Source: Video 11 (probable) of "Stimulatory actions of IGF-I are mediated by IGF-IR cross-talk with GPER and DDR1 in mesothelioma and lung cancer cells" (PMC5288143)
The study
The authors treat IST-MES1 human malignant mesothelioma cells and A549 lung cancer cells with the growth factor IGF-I, and test the roles of its receptor IGF-IR, the G protein estrogen receptor GPER and the collagen receptor DDR1 by gene silencing or inhibitors.

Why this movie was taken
It is probably one of the knockdown set (Videos 7-12), in which IST-MES1 cells were transfected for 24 h with control shRNA or shRNA against IGF-IR or GPER, then treated and filmed. Which shRNA, and whether IGF-I or vehicle was given, is unsure. Single panel, greyscale, apparently transmitted light; no fluorescent marker is described. Images were taken every 10 min for 8 h at 37 °C and 5% CO2, displayed at 10 per second according to the methods; about 41 distinct images are in this file. No printed clock. Scale bar 200 µm.

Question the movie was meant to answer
Do the cells move during the recording under this condition, and if so, how much and in what way?

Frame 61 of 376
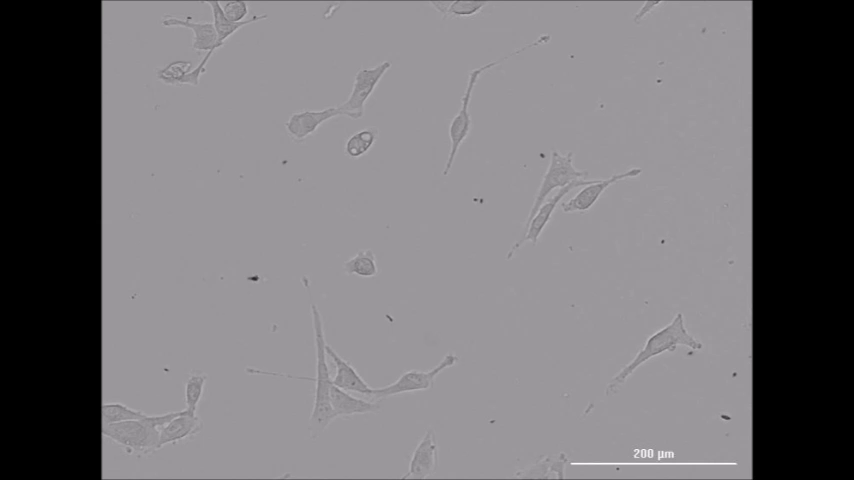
These are IST-MES1-type mesothelioma cells, and the file's opening title card names the condition: shGPER with vehicle, so GPER should be depleted and no IGF-I added. The cells are sparse enough to crawl individually. A cell like this normally moves by polymerising actin to push out a front, gripping the substrate through integrin adhesions, and using myosin II to pull up its rear. IGF-I binding to IGF-IR can feed this cycle through PI3K/AKT and ERK, and in other cells GPER and its target CTGF are needed for migration driven by IGF-I (PMC4351617). This condition is therefore the unstimulated baseline of the GPER arm; how well GPER was silenced cannot be seen here.

The cells are attached and many are already polarised. A long spindle cell spans roughly 220 µm from tip to tip, one of its processes bending midway into a beaded thread, and the forked cell has a broad, two-pronged end opposite a thin, tapering one, probably front and tail. Such long tails suggest that adhesions at the rear release slowly, though they could also be exploratory protrusions. Several cells touch in loose groups without forming an epithelial sheet. A small, compact cell has a ruffled margin, so it may be spreading or retracting. A nearby oval cell holds large vacuoles and lacks protrusions, perhaps from stress. Shape alone shows readiness to migrate; displacement must come from later frames.

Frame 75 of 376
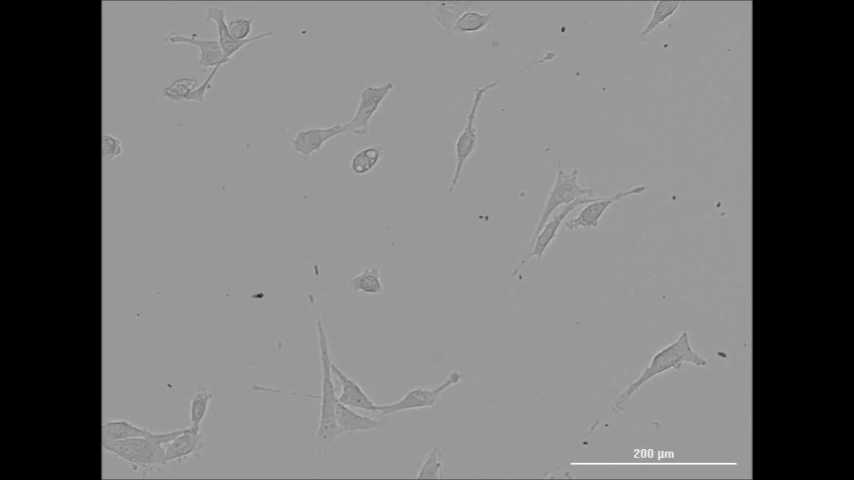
The cells hold their positions over this interval of roughly 10-20 min, and only a few edges are remodelled. Nearly all cells, including the vacuolated one without protrusions, shift together with fixed specks by about 20 µm. That is stage drift, and once it is subtracted the cell bodies have hardly moved. The paired cells keep their contact, and the forked cell's front has not advanced, so its proposed polarity has not yet produced net travel.

The small, compact cell is almost unchanged, so it gives no sign yet of either spreading or rounding up. In the cluster of three, the right-hand cell ruffles at the end nearest its partners while its long outer arm stays put. Local actin assembly probably drives this change, while adhesions hold the bodies in place. A compact cell newly visible at the left edge appeared by more than drift explains; it may be loosely attached or floating rather than crawling. One interval is too short to call the cells non-migratory.

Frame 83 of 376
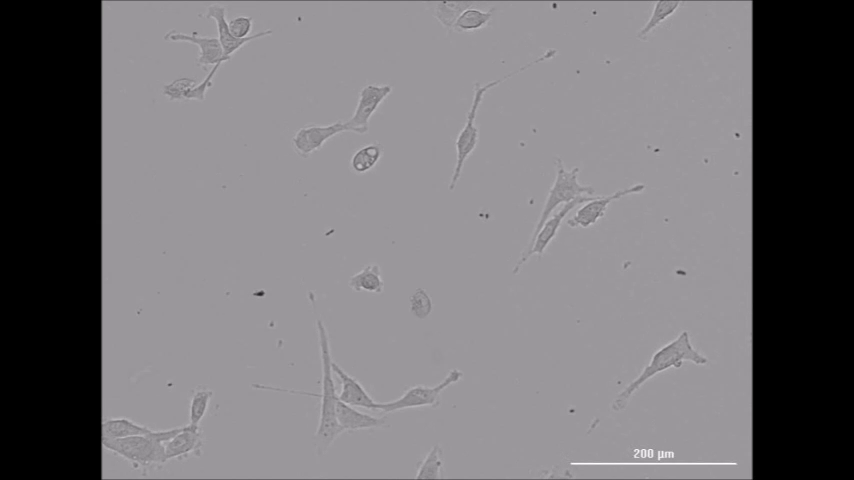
The attached cells stay anchored and change only at their margins, while a loose cell drifts in over roughly one 10-min interval. The paired cells keep their bridge, and the long spindle cell and the forked cell hold their bodies and tips in place. With almost no stage drift this time, this is a real lack of net travel.

The small compact cell now bears several short, blunt lobes around a rounder centre. Actin is probably pushing out in several directions at once, so no single front wins and the cell stays put, although mild retraction could look similar. The long spindle cell shows the first hint of a small lobe at the bend of its upper process, a possible new site of protrusion away from either tip. The oval vacuolated cell keeps both large vacuoles and its smooth outline, so it is stable at this scale.

A granular oval cell has appeared in empty space, while the left-edge cell has gone. Neither left a crawling path, and loose particles also shifted, so both were probably carried by the medium; whether they are the same cell is unclear.

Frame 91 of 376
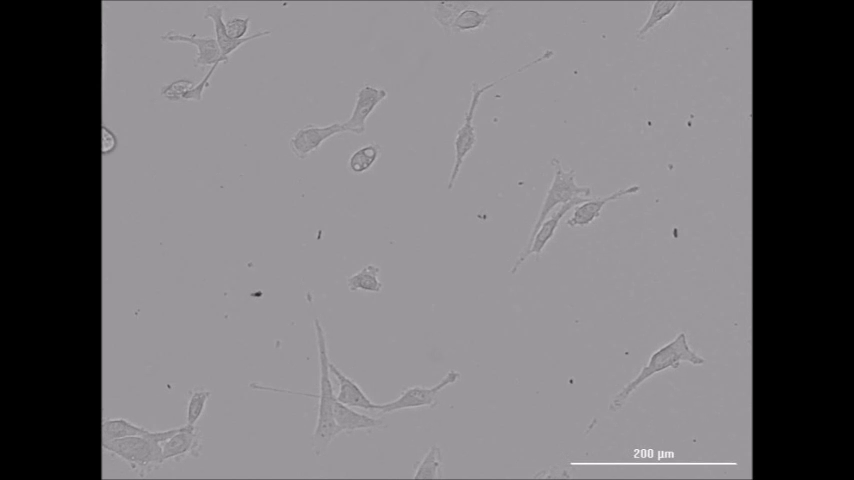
The attached cells remain anchored for another interval of roughly 10 min and reshape only their edges. Once a small common drift of about 3 µm is removed, the paired cells, the forked cell and the long spindle cell have made no clear net advance. Even the thin process reaching out from the lower group keeps its length, so it is neither growing nor being reeled in and is probably held by adhesion at its tip.

The long spindle cell and the right-hand cell of the cluster of three change most. The spindle cell's small lobe at the bend of its upper process becomes distinct, while the right-hand cell keeps ruffling at the end nearest its partners; both probably reflect local actin assembly away from the stretched processes. The small compact cell carries more distinct knobs at its top and along one side, still without a single front.

The granular oval cell has vanished without a trail and a rounded cell appears at the left edge, supporting transport by the medium. The oval vacuolated cell keeps its two large vacuoles.

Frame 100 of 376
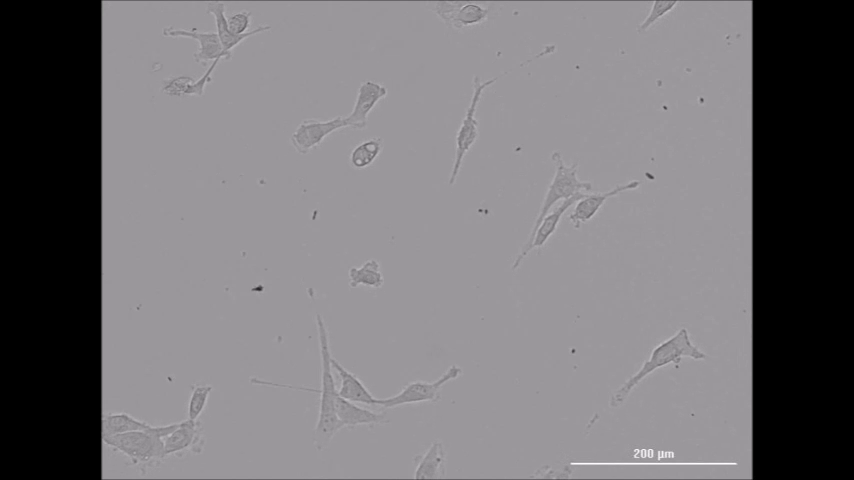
The long spindle cell begins to reorganise without losing either of its attachments. Once a common drift of roughly 6 µm is subtracted, both tips stay where they were; the cell body's outline is bumpier, and the small lobe at the bend of its upper process persists. The thread beyond the bend is thin and beaded, as it was from the start, and can be followed to its fixed tip. The cell is probably under tension between stable end adhesions while its cortex starts to ruffle.

The small compact cell shows separate lobes with a deep notch, without leaving its place, so it probably extends and withdraws its edges repeatedly. The right-hand cell of the cluster of three pushes out a short lobe from its inner end while its long outer arm holds.

The other attached cells, including the pair, the forked cell and the lower group with its thin process, make no clear net advance. The rounded left-edge cell has gone, again consistent with floating.

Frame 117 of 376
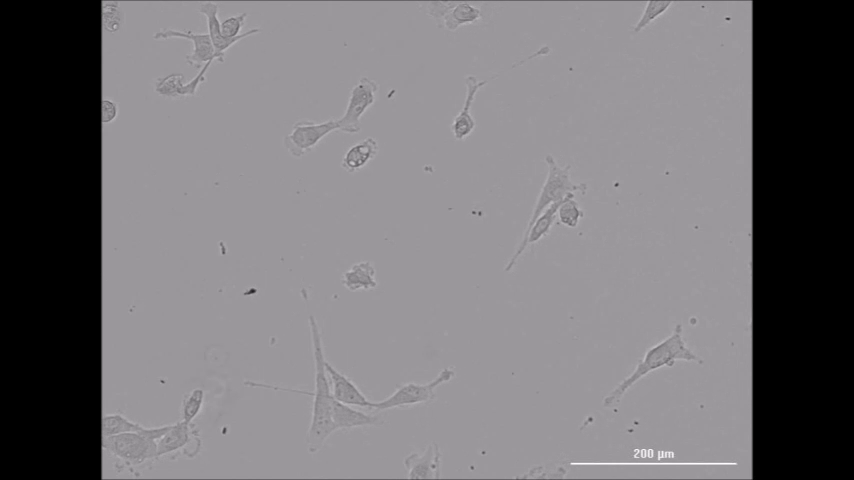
Many of the attached cells change shape together, the largest field-wide event so far. After subtracting about 9 µm of common drift, the long spindle cell has lost its lower process, about 55 µm long: it first turned knobbly, then withdrew within one step between successive images. The body is now compact and sits about 12-15 µm further along the shaft, toward the bend of its upper process, which stays fixed behind a small fan. In the cluster of three, the right-hand cell draws in its long arm equally fast, rounding up about 14 µm closer to its partners. Such speed suggests that tip adhesions let go and stored actomyosin tension recoiled the processes; in HeLa cells, partial loss of adhesion is enough to trigger myosin-driven rounding (PMC10165398). Early mitotic rounding could look similar.

In the same step thin edges open elsewhere: lamellae at the outer ends of both paired cells, a ruffle on the forked cell's upper arm, a rounded lobe in the lower-left group, and a fringe of small lobes on the vacuolated cell, which may be starting to spread, though blebbing is possible. This synchrony hints at a shared cause, such as a disturbance of the dish or a longer gap between images, but the movie does not report one. The bodies of the pair and lower group remain in place.

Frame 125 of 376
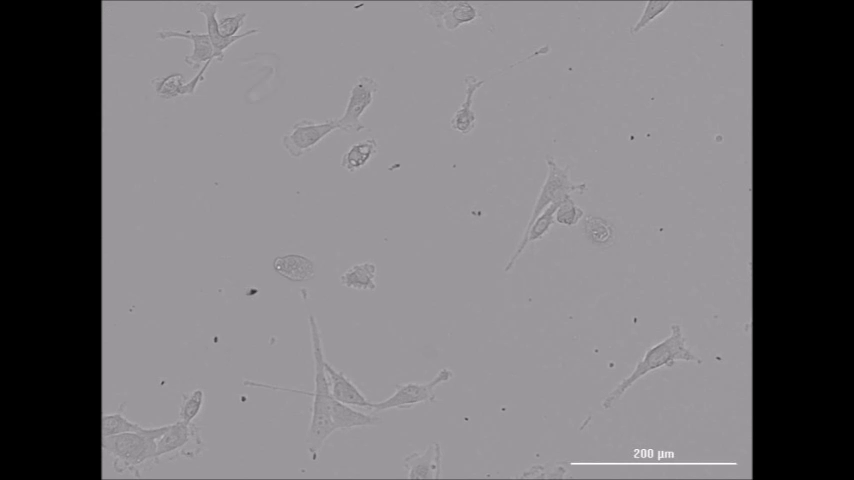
The long spindle cell's recoil has nearly spent itself. After losing its lower process, its rounded body creeps about 6 µm further along the shaft toward the bend of its upper process, against almost no stage drift, and its outline becomes knobbly, as excess membrane on a shortened cell often is. The small fan at the bend stays where it was, so this end probably provides the grip, while the thread beyond it still ends at the same fixed tip.

The right-hand cell of the three neither re-extends its arm nor detaches. An oval cell now beside it is probably a floating arrival, not a division product, since the rounded cell remains intact. Another granular oval cell appears above the lower group without a trail, while two left-edge cells vanish, which again fits transport by the medium.

The pair keeps its bridge; its lower cell's thin outer lamella may have advanced about 4 µm without its body following. In the lower-left group, one cell's broad, smooth margin becomes ragged, probably local retraction. Remodelling continues without sustained travel.

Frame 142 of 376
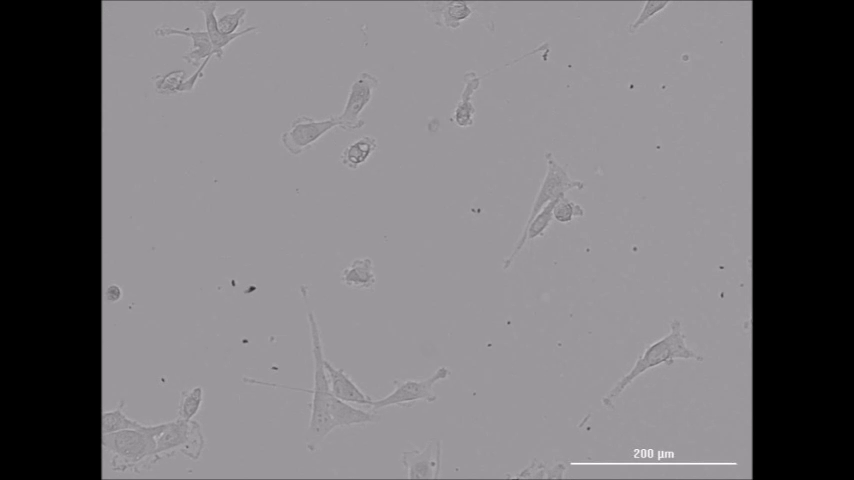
The lower-left group restores a front it had just lost: over roughly 20 min the cell with the ragged margin first becomes angular, then fans out again into a broad, smooth lamella while its body stays put. This supports local retraction followed by renewed actin-driven spreading, a cycle that costs no ground but also gains little.

The long spindle cell keeps shortening slowly. After subtracting about 4 µm of drift, its rounded rear has crept only about 4 µm further toward the bend of its upper process, where the fan widens over the end of the shaft. Residual contraction probably continues against the adhesions at this end. Its thread still runs to the same fixed tip.

In the cluster of three, the right-hand cell rounds up further but keeps a short, blunt outer lobe, either a remnant or new growth, with no sign of division. The oval vacuolated cell keeps its lobed fringe without moving. The neighbouring oval cells vanish without trails, supporting flotation; the pair and forked cell make no clear net advance.

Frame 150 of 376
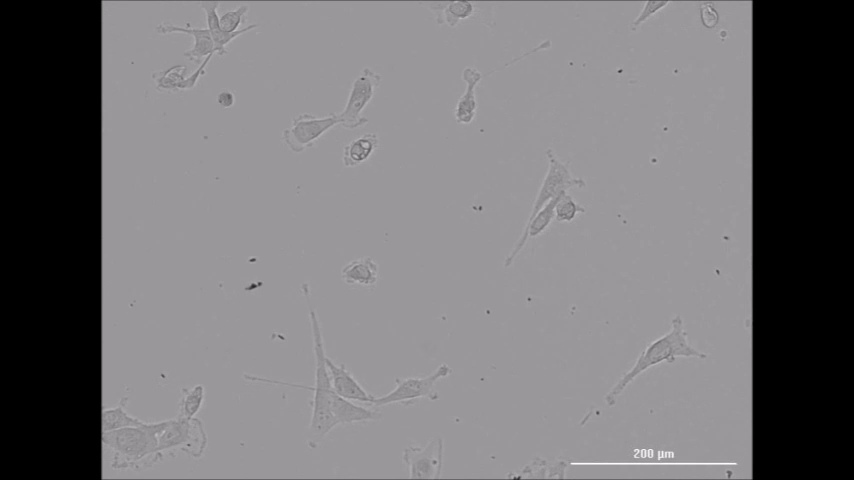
The spindle cell pauses in its shortening and tidies up after its recoil. Once roughly 4 µm of common drift is removed, its rear holds station. Over this interval of about 10 min its knobbly rear becomes a smoother oval behind a waist, probably as excess membrane is taken up and cortical tension evens out. Its small fan at the bend also stays fixed, and the thread beyond still reaches its tip, so contraction and anchorage appear balanced for now.

In the cluster of three, the rounded right-hand cell turns more angular and its blunt outer lobe tapers into a short point. This favours renewed protrusion over mitotic rounding or detachment, though it has not travelled.

The pair's lower cell changes its smooth outer margin to a scalloped one without advancing, probably local ruffling or slight retraction. The lower-left lamella persists, and the forked cell stays put.

A rounded cell and a vacuolated oval cell appear in empty areas without trails as the left-edge cell vanishes, again fitting transport by the medium.

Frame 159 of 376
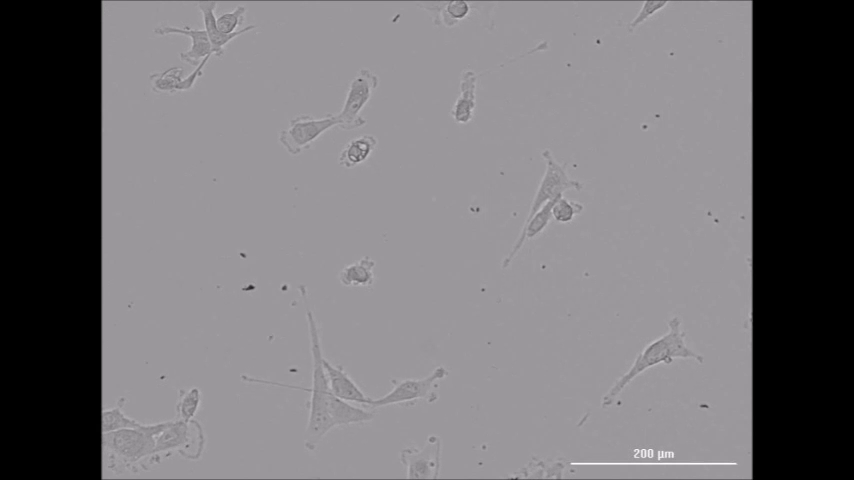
The attached cells stay anchored for another interval of roughly 10 min, and protrusions gained at one margin are offset by losses at another. After removing about 4 µm of common drift, the spindle cell's rear still holds position, while its waist has filled in and the body is more evenly elongated. Cytoplasm and cortex are probably redistributing under a steady tether, whose faint thread still ends at the fixed tip.

The small compact cell draws in much of its lobed margin and keeps its most prominent protrusions on one side. That is a brief asymmetry, not yet a stable front. The right-hand cell of the three rounds again, keeping only a short outer projection, so the renewed protrusion I suggested has not developed.

At the top edge, a cell's body becomes a compact, sharply outlined sphere with faint spread margins still around it. Local contraction or early mitotic rounding could explain this. The pair, the forked cell and the lower group make no clear net advance.

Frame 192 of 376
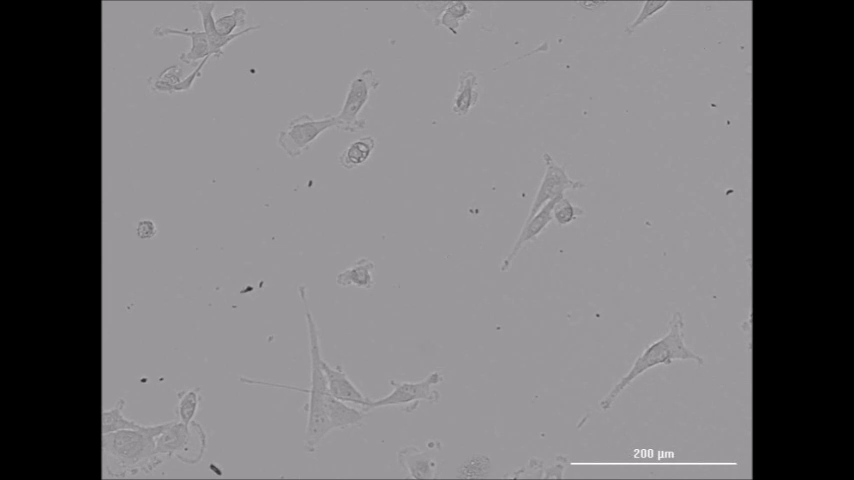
The spindle cell resumes shortening over roughly 40 min, so the balance of contraction and anchorage I proposed was only a pause. Its rear creeps about 12 µm along the shaft toward the bend, where its small fan scarcely moves. The body first pinches at a waist, then becomes a shorter, paler spindle, perhaps flattening as it contracts. This looks like slow actomyosin shortening toward a gripping end rather than another recoil. The thread beyond the bend fades near the cell but still reaches its anchor.

The forked cell pushes its upper arm out about 8 µm and keeps it there, probably by actin assembly, but its body and tail do not follow. In the lower group, the rightmost cell draws in its outer tip by about 6 µm. The small compact cell switches its broad lobe to the opposite side, supporting unstable polarity.

The spherical cell at the top edge becomes oval and spread again without visible division, favouring transient contraction over mitosis. The pair stays in place.

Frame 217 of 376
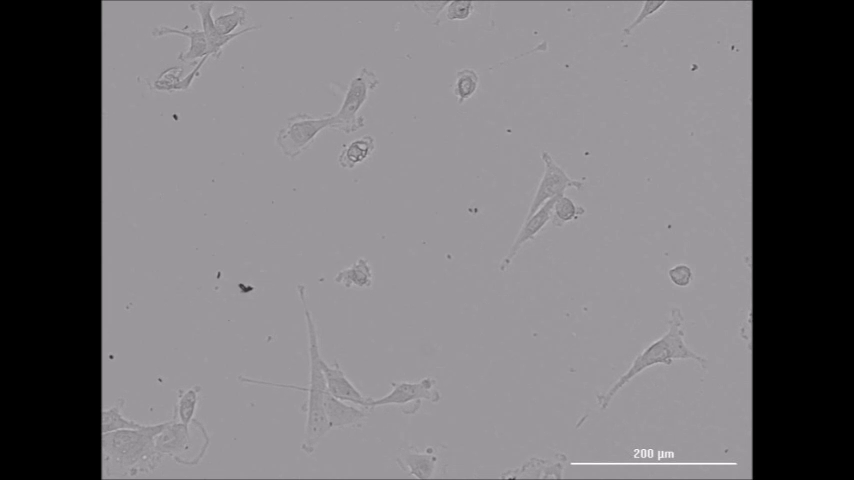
The spindle cell keeps shortening toward the bend, then slows. Over this half hour its centre advances and its rear closes by about 11 µm, nearly all in the first 20 min, and it becomes a compact oval with its small fan now wrapped around the leading side and a short point at the back. The fan's own edge hardly advances. That pattern suggests rear adhesions giving way under actomyosin tension while the leading edge grips. Its thread still reaches the distant anchor, though faint near the body.

Elsewhere, edges change without travel. The small compact cell breaks up its broad lobe into knobs around most of its margin, again losing its asymmetry. The lower-left lamella advances several micrometres with a smooth rim. In the lower group, the rightmost cell reels in its outer tip by roughly another 10 µm and opens a lamella on its lower side. In the upper-left cluster, the rounded cell becomes more angular, with a thin ragged fan at its outer end, probably by actin-driven spreading. The top-edge cell draws in its lower side, suggesting another contraction cycle. The pair and the forked cell keep their places; the oval cell newly beside the forked cell left no trail and is probably floating.

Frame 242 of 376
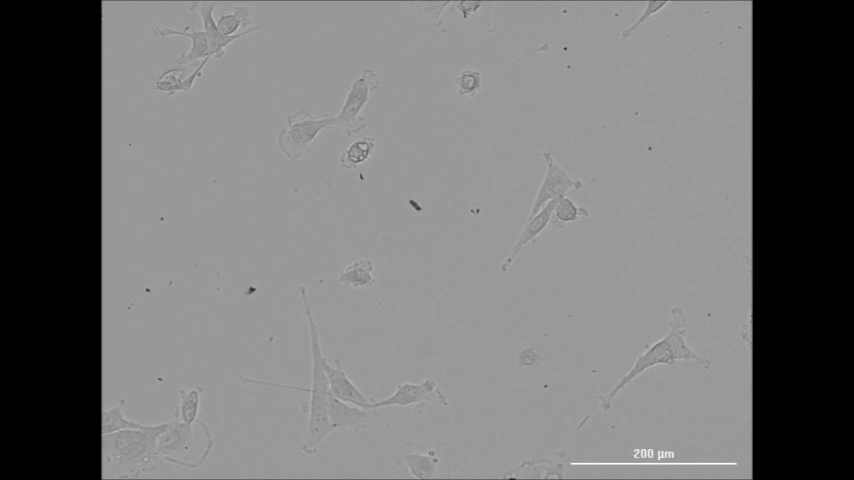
The spindle cell takes another step of rear retraction, then rounds up. With only 2-3 µm of common drift, it holds its small rear point for roughly the first 20 min of this half hour, then draws it in by about 10 µm within the last interval, ending as a compact disc with a lobed margin. Probably the last rear adhesion gave way to actomyosin tension. The cell has now reached the place where its process used to bend. The thread's distant tip is still fixed, but the strand fades close to the body, so its connection there is unproven. The lobes could mark excess membrane or the start of respreading.

In the lower group, the rightmost cell exchanges one protrusion for another: its lower lamella withdraws while a fine process grows from its outer end, without the body following. In the lower-left group, the lamella's smooth rim spreads along the underside, where there had been ragged knobs, while the cell bodies hold. The small compact cell pulls in its side arm and evens out into a scalloped margin. In the upper-left cluster, the rounded cell compacts while its outer fan broadens. The pair and the forked cell make no net advance.

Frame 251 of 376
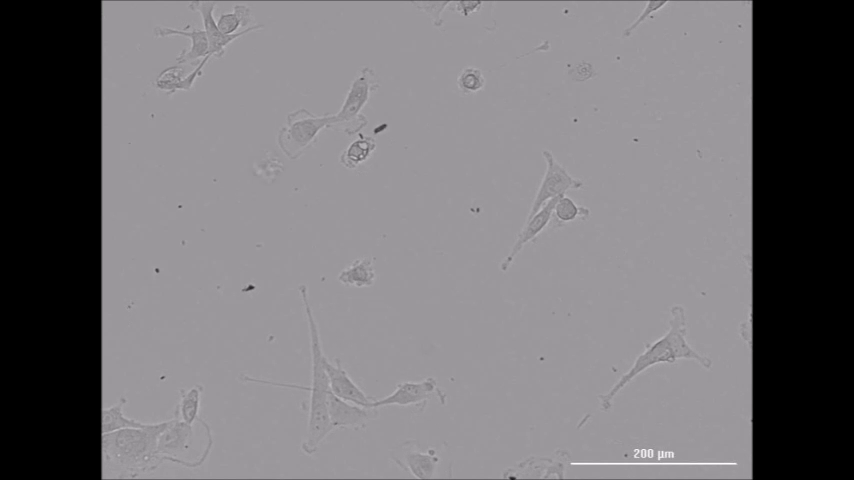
The spindle cell pauses after its last retraction and reorganises its edge. With only 1-2 µm of common drift over roughly 10 min, its centre shifts about 3 µm toward the distant anchor, and its coarse lobes give way to a finer, more even fringe. That fits a cortex relaxing as excess membrane is taken up. It argues against immediate respreading, since no broad lamella or front has formed. The distant tip stays fixed, but the strand still fades before reaching the body.

In the pair, the right-hand cell rebuilds the ragged lamella beside the contact into a smoother, rounded sheet, probably by local actin assembly, without its body advancing. The small compact cell trades its scalloped margin for a few pointed lobes, again without a lasting front. The three-cell cluster, forked cell and lower group stay put; the rightmost cell there keeps its fine outer process.

The oval cell left of the forked cell vanishes while two cells appear in empty areas without trails, again suggesting flotation.

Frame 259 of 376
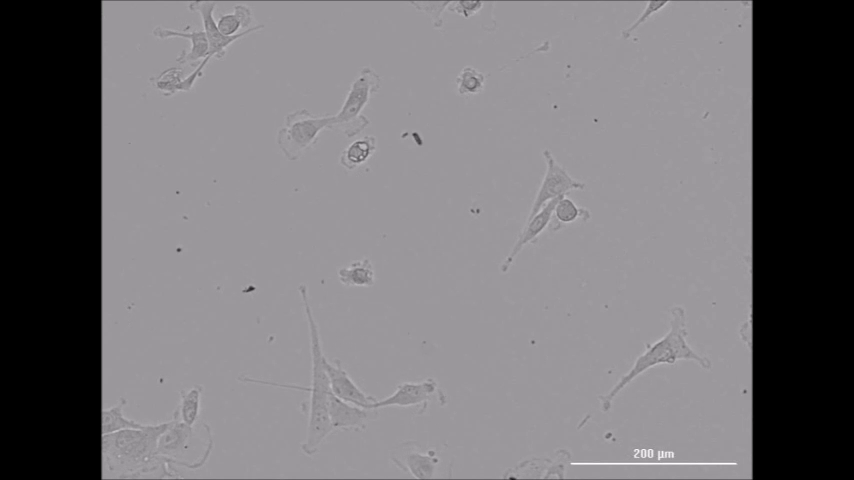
The spindle cell still has not begun to respread, but its smooth edge was only temporary. Over this interval of roughly 10 min, with about 1 µm of common drift, its centre barely moves while the fine fringe breaks into angular lobes around a smaller central body. This weakens my suggestion of a relaxing cortex. Actin is probably pushing out and withdrawing in several directions, although membrane folding under renewed contraction could look similar. The thread to the fixed distant tip can now be followed almost to the cell's edge, so the earlier fading was probably thinning or focus, and the tether is likely intact.

In the three-cell cluster, the upper cell's side arm lengthens by about 4 µm without its body following. The small compact cell shortens its pointed lobes, and the pair's left-hand cell roughens its outer margin. The forked cell and lower group stay anchored. The two isolated cells vanish without trails, supporting flotation.

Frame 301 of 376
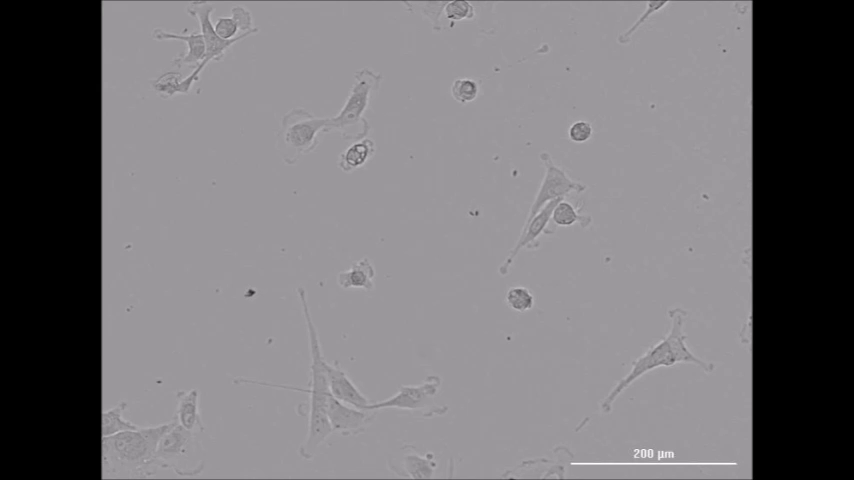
The spindle cell finishes rounding up and slips slightly back from its anchor. Over roughly 45 min, with about 3-4 µm of common drift removed, its lobes merge into a smoother rim around a near-spherical body, and its centre creeps about 7 µm away from the distant tip, a little at a time. The anchored tip stays put, and the faint beaded thread still lies on its old line and can be followed to near the cell's edge. The cell therefore has not clearly broken away: its own adhesions have probably weakened so that it settles backward on a slack or yielding tether, or is nudged by the medium. No front drives this shift.

In the lower-left group, the broad lamella loses much of its crisp outer rim, probably flattening or partly retracting. In the upper-left cluster, the rounded cell's fan spreads into a broad, smooth sheet while its body stays compact. The lower group's rightmost cell replaces its fine outer process with lamellae on both sides of its tip, but its body stays put. The pair and the forked cell make no clear advance. Two round cells appear without trails, probably floating.

